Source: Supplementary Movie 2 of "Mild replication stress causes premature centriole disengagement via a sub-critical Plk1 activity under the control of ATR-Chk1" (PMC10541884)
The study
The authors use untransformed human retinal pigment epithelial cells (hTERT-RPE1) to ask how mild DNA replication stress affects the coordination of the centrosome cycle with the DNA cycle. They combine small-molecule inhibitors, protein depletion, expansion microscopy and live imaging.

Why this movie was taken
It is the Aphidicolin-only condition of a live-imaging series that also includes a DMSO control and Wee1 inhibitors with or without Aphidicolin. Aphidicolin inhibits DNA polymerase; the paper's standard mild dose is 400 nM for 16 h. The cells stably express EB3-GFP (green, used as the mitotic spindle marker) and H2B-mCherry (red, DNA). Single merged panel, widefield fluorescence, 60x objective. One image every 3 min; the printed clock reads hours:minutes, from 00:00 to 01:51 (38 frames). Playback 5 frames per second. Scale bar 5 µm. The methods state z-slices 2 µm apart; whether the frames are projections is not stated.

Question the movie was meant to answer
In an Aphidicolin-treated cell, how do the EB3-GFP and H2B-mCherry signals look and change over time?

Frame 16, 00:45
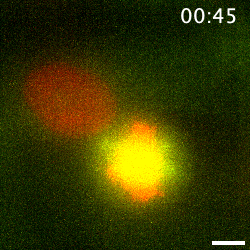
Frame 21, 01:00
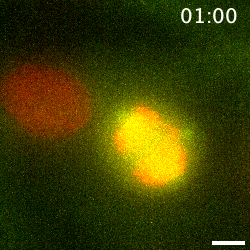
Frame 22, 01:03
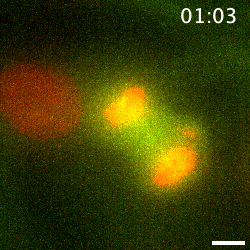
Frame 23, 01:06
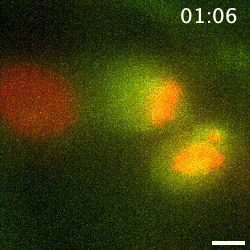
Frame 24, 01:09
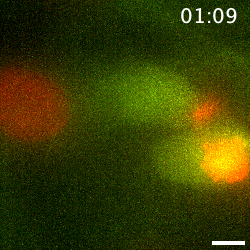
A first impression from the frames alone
A small chromatin body with its own EB3 focus is displaced and then apparently drawn back. Seen: the flank pole is present at 01:00. At 01:03 a body about 2 µm across lies about 5 µm off the spindle axis at that place. At 01:06 it is sharper, capped by a compact EB3 focus, and closer to the main set (about 4 µm), possibly touching it by a thin connection. It is not separate at 01:09. Inference: a leftover pole may hold its own few chromosomes and cluster during anaphase, after the checkpoint is satisfied, rescuing them from forming a micronucleus. An acentric fragment or concealment behind the set remains possible.

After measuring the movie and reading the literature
Stray chromatin beside a leftover extra spindle pole
In one human cell with mildly slowed DNA copying, a small piece of chromatin is left to the side as the chromosomes separate, close to what may be a leftover extra spindle pole, but the film cannot show whether it later rejoined the main nucleus.

When DNA copying is mildly slowed, these cells can enter mitosis with extra spindle poles, because paired centrioles come apart too early. This movie is the paper's example. Four EB3 foci surround the nucleus at 00:06 and the cell later divides into two. What happened to a leftover pole on the flank, and to chromatin beside it?

The tests that would settle this cannot be run here: there is no centromere or centriole marker and no z-stack, and the decisive frames are saturated and cropped. All that follows is one cell.

The chromatin body is real. It stands 22 and 30 background SD above its surroundings at 01:03 and 01:06, is about 1-2 um across, and lies 4-5 um off the spindle axis. One frame earlier, chromatin fills the gap between the separating sets on that flank (red 215 against 165 opposite). This looks more like lagging DNA than like chromosomes gathered at a separate pole.

The EB3 focus is partly supported. At 01:00 and 01:06 it is the only focus in the cell above z 5, and at 01:06 it sits 0.64 um from the body, closer than 99% of cell positions. But at 01:03 the nearest peak is weak and 1.6 um away, no better than chance. Bleed-through is excluded.

"Drawn back" is not established. The body's distance to the main set falls from 5.2 to 4.3 um over two frames in which the axis also shortens from 11.2 to 9.8 um. From 01:09 the main set is saturated, blurred and cut by the crop edge, where the body should be. A flank focus is seen there at 01:09, but its persistence to 01:21 is weak (z 2.3-3.8), so neither merging nor staying apart is shown.

The most likely account is lagging chromatin after a transient multipolar spindle, beside an extra pole that had not fully joined (about 60%). The cause is inferred. The main rival is a fragment or laggard unrelated to the focus (about 22%); Movie 6 shows chromatin tags with no extra pole. The combination appears in 0 of 5 other movies, none of which is the same condition.

The paper prints this cell in Fig. 3A, and its 01:03 inset shows the body, unmarked. No passage I found mentions it. The same group reported in 2019 lagging DNA in 31% of multipolar against 5% of bipolar Aphidicolin-treated cells, with 80-90% ending in micronuclei, which makes rescue the less expected outcome. Uncropped z-stacks of this cell would settle the fate.

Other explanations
1. Acentric fragment or ordinary laggard with no role for the EB3 focus (about 22%). For: about half of Aphidicolin lagging DNA was inferred to be whole chromosomes, so the rest fragments; no EB3 focus at the body at frame 22; stray chromatin without an extra pole in Movie 6. Against: chance overlap at frame 23 is about 0.8% and the flank focus precedes the body there.
2. The first reader's idea: a minor pole with its own few chromosomes, clustered late and rescued (about 10%). For: co-location at 01:06, smaller gap. Against: chromatin spans the gap between the sets on that flank at frame 21; fate not visible; if the focus at frames 24-28 is the pole, it had not merged, but that persistence is weak.
3. An arm or edge of the nearer set in projection (about 8%). For: the axis shortens from 11.2 to 9.8 um. Against: a valley between body and set in both frames.
For the disappearance: hidden in the saturated set at the crop edge (most likely), real fusion, or a micronucleus out of view.

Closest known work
Nearest: PMC6687892 (opened, passages). Same lab, drug, RPE1 EB3-GFP/H2B cells. Same: transient multipolar spindle then lagging DNA (31% against 5%), with an example in its Fig. 3a by the legend (figure not viewed); 80-90% of lagging DNA ends in micronuclei. Left as new: only a possible EB3 pole beside the lagging DNA in anaphase, in one cell and clear in one of the body's two frames; that paper says nearly all poles cluster before anaphase.
PMC2719800 (opened, passages): pole coalescence before anaphase leaves merotelic lagging chromosomes. Differs: CIN cancer cells; evidence on attachments from fixed cells.
PMC5474744 (opened, passages): in RPE1, separated centrioles re-associate within 25 min of monastrol washout, and HSET clusters disengaged centrioles. Differs: mitotic delay, no chromatin body described in the passages read.
PMC8629432 (not opened, abstract): most lazy kinetochores are corrected in anaphase by Aurora B. Differs: not multipolar spindles.

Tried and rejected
- Green bleed from H2B as the source of the focus: rejected, about 4 levels at most.
- Body as noise: rejected, 22 and 30 SD; also in the paper's figure.
- Chance overlap of focus and body: about 0.8% of cell pixels at frame 23, but 14% at frame 22, so that frame gives no support.
- Two persistent foci in one daughter as proof that the pole did not merge: withdrawn as proof; visible by eye in filtered images but only z 3.0-3.8 at frames 26-28.
- Following the body after 01:06 with thresholds from 110 to 250: failed, saturation and crop edge.
- A later micronucleus: none separate in view, but the daughters overlap and are cut off, so this null does not count.
- The small upper object at 01:09-01:12 as the body: rejected; it is more likely the upper daughter set out of focus, which brightens again at 01:15-01:18.

